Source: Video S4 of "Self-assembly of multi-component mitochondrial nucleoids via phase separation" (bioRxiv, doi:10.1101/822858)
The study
The authors examine how mitochondrial nucleoids, the membrane-free assemblies of mitochondrial DNA (mtDNA) and packaging proteins such as TFAM, are organised, in purified components and in human cells, including skin fibroblasts from patients with the premature aging disorder HGPS.

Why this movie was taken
It films live primary wild-type (non-HGPS) human skin fibroblasts under stress. Cells were incubated with the DNA intercalator ethidium bromide for about 30 min before imaging and filmed under phototoxic illumination. Magenta, MitoTracker Deep Red (mitochondria); green, PicoGreen (mtDNA). Top panel: both channels merged; bottom panel: green alone, same field. Laser scanning confocal (LSM780), maximum intensity projections of z-stacks every 30 s; 50 frames, printed clock 00:00 to 24:30 (min:s). Scale bar 2 µm.

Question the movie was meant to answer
How do the number, size, shape and position of the mtDNA spots, and the form of the mitochondria, behave over time under this combined stress?

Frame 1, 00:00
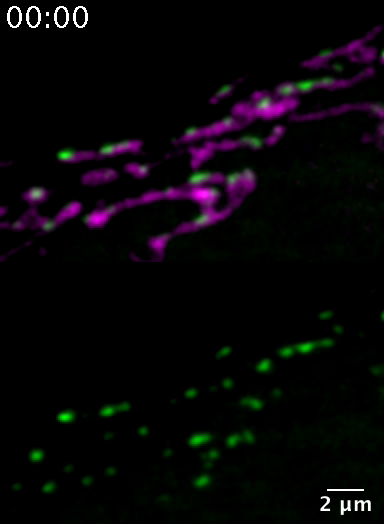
These fibroblast mitochondria are still mostly tubular, and their mtDNA is still spread among many separate nucleoids. Each nucleoid packs one or a few mtDNA copies with TFAM inside the matrix. In healthy cells the nucleoids stay small and spaced along a network that constantly fuses and divides, which spreads the genomes through it. Two stresses test that arrangement here: ethidium intercalates into mtDNA, unwinding it and disturbing its replication and transcription, while intense light on the dyes probably generates reactive oxygen species that damage membranes and DNA. If nucleoids behave like liquid droplets, swollen mitochondria might let them meet and coalesce; if they are more solid, they might only cluster.

MitoTracker outlines branched and looped tubules running roughly parallel, plus shorter pieces and a few rounded ends, so the network is already partly fragmented or locally swollen. With ethidium on board for about 30 min, this is not an unstressed baseline. PicoGreen marks roughly 25 to 30 mtDNA spots, nearly all on mitochondria. Many are submicrometre; others are brighter and elongated along the tubule, including a beaded row of three, probably neighbouring nucleoids not fully resolved. Because ethidium can displace or quench PicoGreen, brightness is only a rough guide to mtDNA content.

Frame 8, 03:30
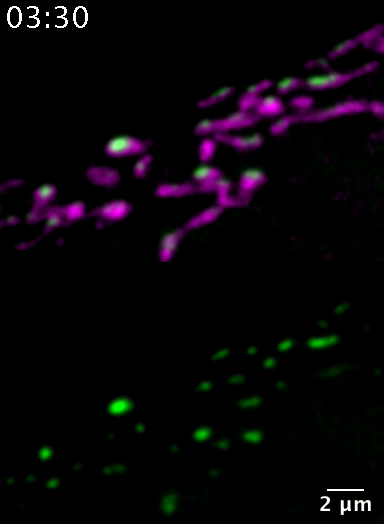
The network is breaking up and its tubules are shortening, and where a tubule contracts its nucleoids are brought together. The clearest case is the isolated mitochondrion at the left: its terminal nucleoid, about 3 µm from the far end of a neighbouring pair at 00:00, is beside it by 00:30, and by 01:00 all form one bright ovoid. The combined PicoGreen stays constant within about 5%, so all three probably contributed. The thin thread to the network persists at 00:30 and is gone by 01:30, and the ovoid stays single through 03:30. Two nucleoids at the tip of the looped mitochondrion likewise become one spot. This speed fits liquid-like coalescence, though tight clustering below the resolution limit would look similar.

Fission has the opposite effect, isolating genomes: a gap opens in the tubule holding the beaded row by about 03:00, apparently leaving one nucleoid in its own fragment while the other two form a short rod. The long lower tubule parts between 03:00 and 03:30, leaving a swollen piece. Drp1-driven division, or retraction of membranes under light-induced oxidative stress, could do this. Many small nucleoids in still-thin tubules remain separate, so ethidium alone probably does not force merging; local mitochondrial shape seems to matter.

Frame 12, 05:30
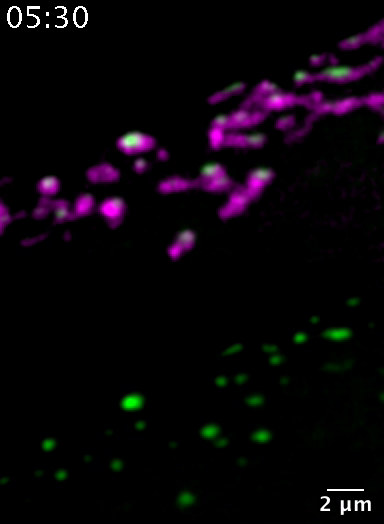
Fragmentation now sorts the genomes unevenly. The lower branch of the looped mitochondrion narrows and parts by 04:30. Its severed tip carries off a broad, diffuse mtDNA signal that becomes one compact, rounder spot as the fragment shortens, through compaction, merging or simple reorientation. A small piece left beside the large ovoid nucleoid has no detectable PicoGreen, so division can probably produce fragments with little or no mtDNA.

Neighbours also join. In the swollen mitochondrion at lower left, two faint nucleoids become a single spot by about 05:00. In the upper tubule, two of the three beaded nucleoids lose their notch and form one smooth rod, and the gap isolating the third closes again by 05:30, so that separation was brief. But two nucleoids sharing the swollen body at the branch point stay distinct throughout, so close quarters alone do not guarantee quick merging; inner-membrane folds or tethering may hold them apart. In A549 cells too, swollen mitochondria hold several discrete nucleoids (PMC7993880).

Membrane remodelling is not purely one-way: the remaining branch balls up at 05:00, then elongates again, and a short mitochondrion joins or overlaps the tubules above it. The large ovoid stays single.

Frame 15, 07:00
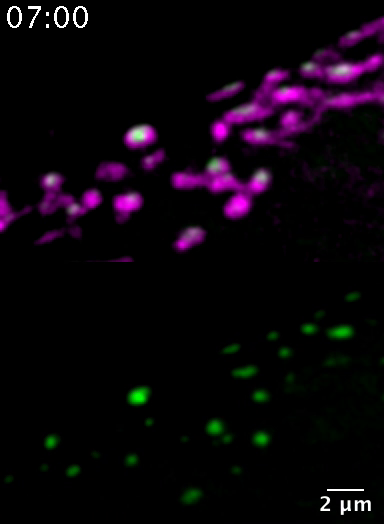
Two more nucleoids appear to coalesce inside a mitochondrion that is still tubular. Neighbouring PicoGreen spots in the upper arm of the hooked mitochondrion are separate at 05:30, linked as a dumbbell at 06:00 and one elongated body by 06:30. It stays rod-like at 07:00, perhaps because the narrow tubule confines it, so gross swelling is not required for joining, though close apposition below the resolution limit remains possible.

The hook then parts by 07:00, leaving a rounded end with no clear mtDNA between two nucleoid-bearing arms, again dividing genomes unequally. Two small fragments beside the large ovoid move into contact, one with faint mtDNA and one without detectable signal; fusion could restore genomes to the latter, but contact alone does not show matrix mixing. The pair at the branch point still stays distinct while the adjoining branch rounds up again, and the severed fragment's mtDNA spot elongates again, favouring reorientation or reversible deformation.

MitoTracker has meanwhile brightened in most mitochondria, by about half in total since 00:00. A companion film without ethidium brightens slowly too, so this is probably an effect of light, dye unquenching or swelling rather than of ethidium.

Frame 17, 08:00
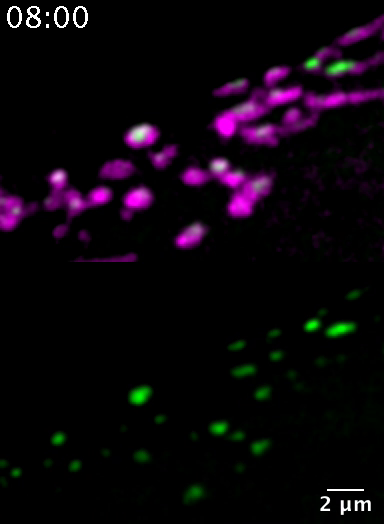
One mitochondrial tubule among the upper parallel bundle probably loses its membrane potential. Between 07:00 and 07:30 MitoTracker drops sharply around its nucleoids and dims along the adjoining stretch, while neighbouring mitochondria stay bright, pointing to a shared local failure, perhaps opening of a permeability pore after oxidative damage. This is the tubule that began with the beaded row: one nucleoid is still a round spot and the other is the rod formed by its two neighbours. Their combined PicoGreen about doubles by 08:00 while they remain separate. That need not mean more mtDNA: ethidium is a cation held in by the potential, so its escape could relieve PicoGreen quenching. Bleaching alone would not explain such a selective, abrupt loss.

The rounded end of the hook rejoins or presses against its upper arm by 07:30, then swells, so the parting at 07:00 was not lasting there. At the branch point, the swollen body pinches into beads and its left lobe pulls away. The unmerged pair now occupies adjacent beads, slightly farther apart, so fission may be removing their chance to coalesce. The large ovoid stays single.

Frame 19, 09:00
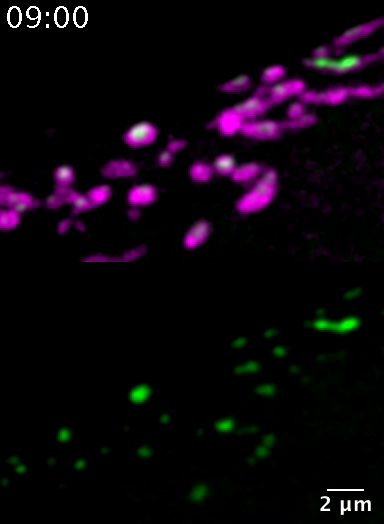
In the tubule that probably lost potential, the two brightened nucleoids now become linked. They are still apart at 08:30, but by 09:00 a PicoGreen bridge joins them into a long dumbbell. Their combined PicoGreen stays about the same as they join, so neither has simply left the plane or faded, and all three nucleoids of the original beaded row now lie in one body. A thin MitoTracker outline remains along the tubule, so they probably share a continuous, narrow compartment. The bridge could be an early neck between merging droplets, or mtDNA spreading or drawn out as the matrix changes; whether it shortens and rounds up should tell.

Near the branch point the reverse occurs. As the rounded branch stretches into a curved rod and appears to part from its neighbouring bead, its single-looking nucleoid lengthens and resolves into at least two small spots. It either came apart or was always a cluster that the stretching made visible.

The body formed in the hook's upper arm is also two-lobed again, which favours close association or incomplete merging there. Such reversible contact is common without stress: in HeLa cells nucleoids in one mitochondrion often attach, move together and detach (PMC5595809). The large ovoid, by contrast, stays single, as expected for a stable merged nucleoid.

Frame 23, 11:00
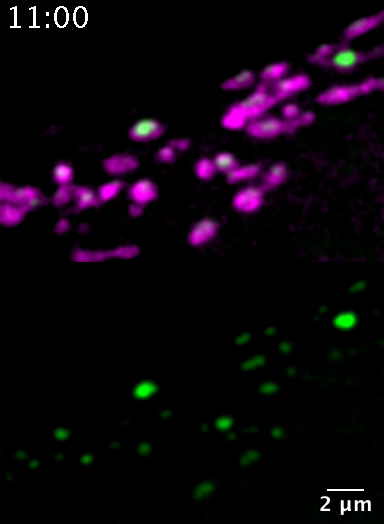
The nucleoids in the depolarised tubule now complete what looks like coalescence, but not as a smooth relaxation. Their PicoGreen dumbbell shortens to a thick rod by 09:30 and then holds, about 1.6 µm long and over twice as long as wide, through 10:30. Within the next 30 s it becomes an ovoid about 1.1 by 0.75 µm, with little change in total PicoGreen. The bridge was therefore probably an early neck. A free viscous droplet would round steadily, so the long plateau and sudden shortening suggest that the narrow tubule confined the body until it gave way or retracted.

The mitochondrion holding the large ovoid nucleoid probably begins to depolarise as well: its MitoTracker falls by about a third between 10:00 and 10:30 while PicoGreen persists, and brightens modestly by 11:00. Ethidium escape could again explain that brightening.

The curved rod narrows into a swollen lower body and a small upper fragment, still nearly touching. One nucleoid goes with the upper fragment, while the others gather into one elongated spot below, so the same reshaping separates some genomes and crowds others. The hook's two-lobed nucleoid becomes a single rod again, suggesting reversible association or incomplete merging.

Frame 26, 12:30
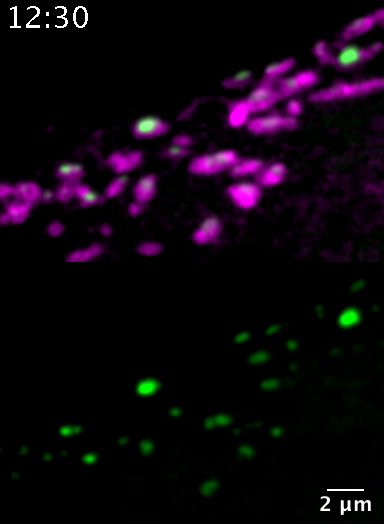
Potential loss is probably spreading one mitochondrion at a time. In a swollen fragment at far left, MitoTracker drops by about 40% between 11:30 and 12:00; its nucleoid then brightens and becomes a dumbbell by 12:30. A small fragment near the large ovoid dims by 11:30 and a short mitochondrion beside the upper bundle by 12:30, each with more visible PicoGreen. Repetition supports ethidium escape relieving quenching, but the link is not strict: in the chain below the dumbbell one fragment dims by 11:30, yet the nucleoid that brightens most, by about two-thirds, lies in its neighbour, where MitoTracker falls only modestly. The dumbbell shows that a depolarised nucleoid can also spread or reveal two parts.

Near the branch point, two separate beads touch by 11:30 and form one continuous-looking rod by 12:30, probably by fusion. Their unequal nucleoids now abut but stay two-lobed, so sharing a compartment comes before any merging. Membrane activity persists elsewhere: the bottom tubule parts by 12:00, and a thin thread without detectable mtDNA extends from the bundle's swollen end, probably pulled by motors along microtubules.

Both large ovoids stay single despite brief elongation, as expected for deformable but stable merged nucleoids.

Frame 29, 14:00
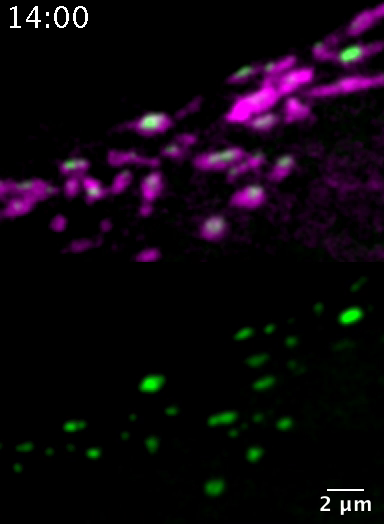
Potential loss now probably sweeps through the cluster near the branch point, still one mitochondrion at a time. A short fragment and its right-hand neighbour lose MitoTracker by 13:30; the joined rod and the swollen body below follow by 14:00, as does a mitochondrion under the upper bundle. The severed lower mitochondrion dims over the same minutes and rounds into a near-sphere along with its nucleoid, as swelling after potential loss might do. Their nucleoids stand out more as the dye falls, and PicoGreen across the cell rises despite bleaching, again fitting ethidium escape. Two companion films without ethidium show no comparable paired change in 12 minutes. A MitoTracker haze builds in the cell body beside the mitochondria, so dye is probably released; the bundle's still-polarised swollen end grows brighter, perhaps by taking some of it up.

Inside the rod, the unequal nucleoids become one nearly continuous elongated body by 14:00, consistent with merging once they share a compartment, though they have not rounded. The swollen body's diffuse nucleoid also becomes more compact. By contrast, the far-left dumbbell stays two-lobed, so depolarisation does not guarantee rapid coalescence.

The thin thread fades and breaks by 14:00, leaving a fragment without detectable mtDNA near the large ovoid. Both large ovoids remain single.

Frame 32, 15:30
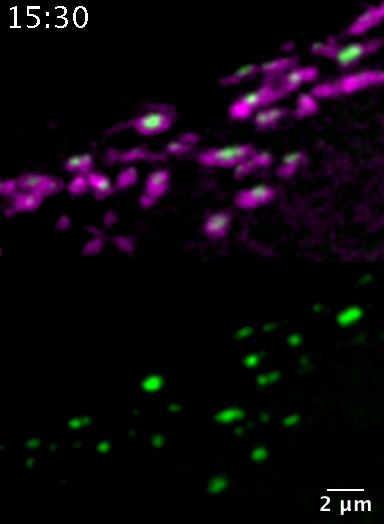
The bundle's swollen mitochondrion now probably depolarises too. MitoTracker falls along most of it by 14:30, so its earlier brightening may have been dye unquenching just before potential loss, not only uptake of released dye. The tip stays bright through 15:30, suggesting it is already partitioned off by its inner membrane. In the dimmed part, two nucleoids brighten, again consistent with ethidium escape. One condenses from an elongated, lobed form into a compact spot with a faint remnant beside it by 15:30, so compaction can follow potential loss within about a minute.

Just below, the opposite occurs: a depolarised mitochondrion's single-looking nucleoid resolves into two touching lobes by 14:30 and stays that way. The fused rod's nucleoids become one smooth spindle, about half again as bright as at 14:00, strengthening the case for merging there, though it has not rounded.

The thin fragment left from the broken thread appears to connect with the large ovoid's mitochondrion at 15:00, then fold back by 15:30. No mtDNA visibly enters it, and both large ovoids remain single.

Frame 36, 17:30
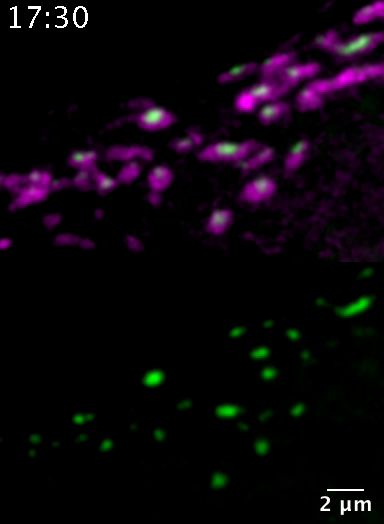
Merged nucleoids now relax or stretch, depending on how their mitochondria constrain them. In the rod formed by two joined mitochondria near the branch point, the mtDNA spindle shortens to a compact ovoid by 16:30 and stays so, supporting coalescence followed by relaxation. Beneath the bundle, the depolarised mitochondrion's touching lobes become one spot by 16:30 and a rounder one by 17:30, so the earlier resolution into two was reversible. The far-left dumbbell still does not merge.

The upper large ovoid, about 1 µm long at 16:00, is suddenly drawn into an uneven body about 1.5 µm long by 16:30 and a curved, tapered rod by 17:30. A faint PicoGreen tail reaches from it toward a small neighbouring nucleoid over the same minutes, so part of its mtDNA may be pulled out as a thin strand. Its surrounding mitochondrion lengthens too, so tension or confinement probably deforms it; incomplete internal mixing is also possible. The left large ovoid stays compact.

Potential loss probably reaches two more fragments: one in the chain below the dumbbell loses MitoTracker by 16:00 without its nucleoid brightening, and one beside the long tubule by 16:30, leaving a hollow-looking outline. The bundle's tip remains bright, supporting its isolation.

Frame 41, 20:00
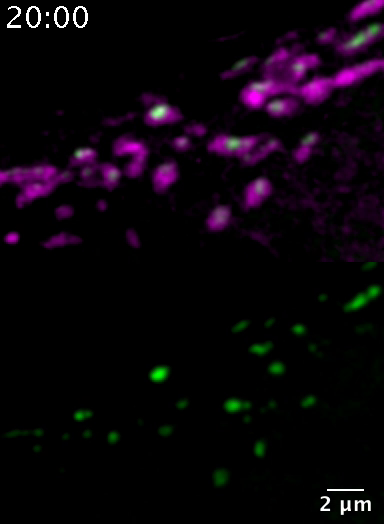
The largest merged nucleoid is now stretched and beaded, and one smaller merger begins to show two parts. In the upper bundle, the curved rod formed from the upper large ovoid lengthens to about 2 µm, becoming uneven by 19:00 and strongly lobed by 20:00 with a distinct knob at one end, but its lobes stay connected. Its mitochondrion stays drawn out, so tension or uneven constriction is probably deforming one cohesive body; incompletely mixed mtDNA is also possible. In the fused rod near the branch point, a small side lobe appears from 18:30 and persists, which weakens the case for complete coalescence there. The left large ovoid stays compact.

Membranes still join: a fragment without detectable mtDNA meets one with a faint nucleoid and forms a continuous-looking hook by 18:30, probably through fusion. Nearby, a small bud is drawn into its swollen neighbour by 19:00.

In the lowest rounded mitochondrion PicoGreen dims by about a third, but several other nucleoids fade as much, so bleaching or dye loss explains this better than a loosening nucleoid. No new abrupt potential loss is evident.

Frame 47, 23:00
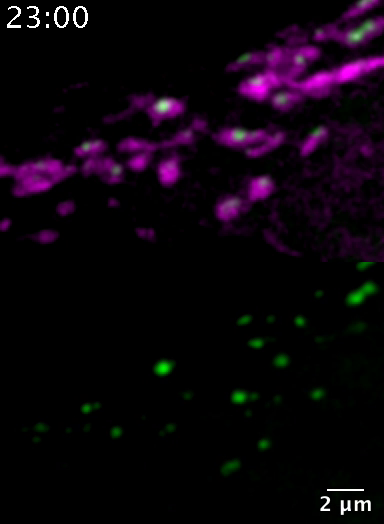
Mitochondria still make contacts this late, but their nucleoids do not readily merge across them. The hooked mitochondrion without clear mtDNA uncurls, and by 21:30 its upper arm reaches a small mitochondrion with a faint nucleoid as a thin, continuous-looking tubule. Its lower arm ends up as a separate-looking piece. In the upper bundle, the long, still-bright tubule swells at its near end and a bridge to the bundle's bright tip thickens into a continuous-looking band by about 22:30. Fusion, or overlapping tubules, could explain both; no PicoGreen visibly crosses. The two rounded mitochondria below come into contact by about 22:00, yet their nucleoids stay apart, so a membrane barrier probably remains. The lower nucleoid elongates again by 23:00, so its rounding was reversible.

The bundle's lobed mtDNA rod reaches about 2.2 µm near 21:30, then shortens into a thick dumbbell about 1.7 µm long without rounding, as expected for partial relaxation held back by confinement or incomplete mixing. The fused rod's side lobe becomes a nearly separate spot, further weakening complete coalescence there. The left large ovoid remains single, so the most stable merger still persists.

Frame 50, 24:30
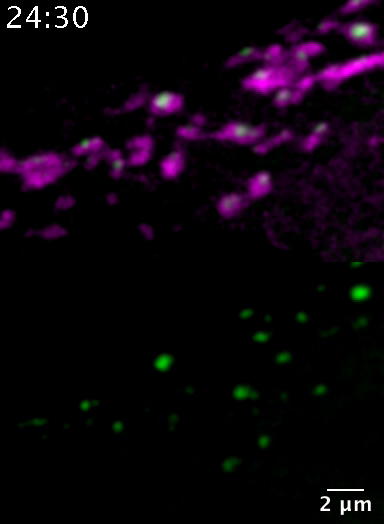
The upper bundle's deformed nucleoid snaps back into one compact ovoid as its mitochondrion does the same. Its mtDNA is still a dumbbell about 1.9 µm long at 24:00, but by 24:30 it is smooth and about 0.9 by 0.7 µm inside a shortened, swollen mitochondrion. Its total PicoGreen is unchanged while its peak rises by about a third, as expected if the same mtDNA packs closer together; a rod merely turned end-on would probably lose summed signal in a maximum projection. Rounding within 30 s after more than seven minutes stretched fits one cohesive, liquid-like body released from tension or confinement.

Membrane contacts keep switching partners. The small mitochondrion with a faint nucleoid loses its link to the curled, mtDNA-poor arm and by 24:30 is joined by a thin bridge to the fused rod. Their nucleoids stay apart, while the rod's side lobe again abuts its main spot.

The left large ovoid remains single and the far-left dumbbell unmerged, so the cell ends with dispersed small nucleoids alongside a few enlarged, mostly stable mergers.

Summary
These fibroblast mitochondria normally keep mtDNA dispersed in small nucleoids along a network that fuses and divides. Under ethidium and intense light, much of the network fragments: at 00:00 it is mostly branched tubules, and by 07:00 its lower part is largely short, swollen pieces, while long tubules survive in the upper bundle. Shortening brings nucleoids together. The left mitochondrion's end nucleoid and neighbouring pair become one large ovoid by 01:00, which then stays single. In the upper bundle, two of three beaded nucleoids form a rod (by 05:30); rod and third nucleoid brighten as MitoTracker drops (07:30 to 08:00), bridge (09:00) and become one ovoid (11:00). MitoTracker brightens slowly at first, then falls abruptly in one mitochondrion after another until about 16:30, probably depolarisation. Two joined mitochondria near the branch point bring unequal nucleoids together (12:30), which form a compact body by 16:30, but a side lobe later reappears. The upper ovoid is stretched with its mitochondrion (16:30 to 24:00), then rounds again by 24:30. Membranes keep making contacts, yet many nucleoids stay small and separate.

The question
The movie answers this partly. Local coalescence is well supported (00:00 to 01:00; 08:30 to 11:00): neighbours become one larger ovoid about 1 µm long with total PicoGreen nearly conserved, and the two large ovoids last. The total count does not fall clearly, about 30 spots throughout until late fading, because mitochondria drift through the field and faint spots come and go. Shape follows the mitochondrion and is reversible (17:30, 24:30), and position depends on fragmentation, which crowds some nucleoids and isolates others. The far-left dumbbell (12:30 to 24:30) shows that closeness is insufficient. Companion films of these fibroblasts without ethidium also show nucleoids joining under light, so ethidium is not required for it. Without dim-light controls or super-resolution, the movie cannot isolate ethidium's own effect, or always distinguish merging from tight clustering.

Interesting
1. Mitochondria lose MitoTracker singly and abruptly while their nucleoids often brighten, some about twofold (08:00, 12:30 to 14:30). Depolarisation may release ethidium and relieve PicoGreen quenching; two 12-minute companion films without ethidium show no such paired change, but one nucleoid here brightened with little loss of MitoTracker. I am moderately sure of depolarisation, less sure of ethidium escape. Test with TMRM, ethidium fluorescence, an uncoupler, and a permeability-pore inhibitor.

2. Some fragments lack detectable PicoGreen (from 04:30), and later contacts do not visibly supply mtDNA. Division under stress may create genome-free mitochondria. I am moderately sure of low signal, unsure that DNA is absent. Test with anti-DNA and TFAM labelling after fixation, and a photoactivatable matrix marker for fusion.

3. The upper nucleoid twice holds an elongated shape, for about 1.5 minutes and then over seven, and each time rounds within 30 s with its PicoGreen nearly conserved; the second time its mitochondrion visibly shortens with it. Organelle shape may hold a cohesive, viscous droplet out of equilibrium. I am fairly sure nucleoid and mitochondrion change together at 24:30, unsure of cause. Test with fast 3D imaging, photobleaching recovery of TFAM, and microtubule disruption.

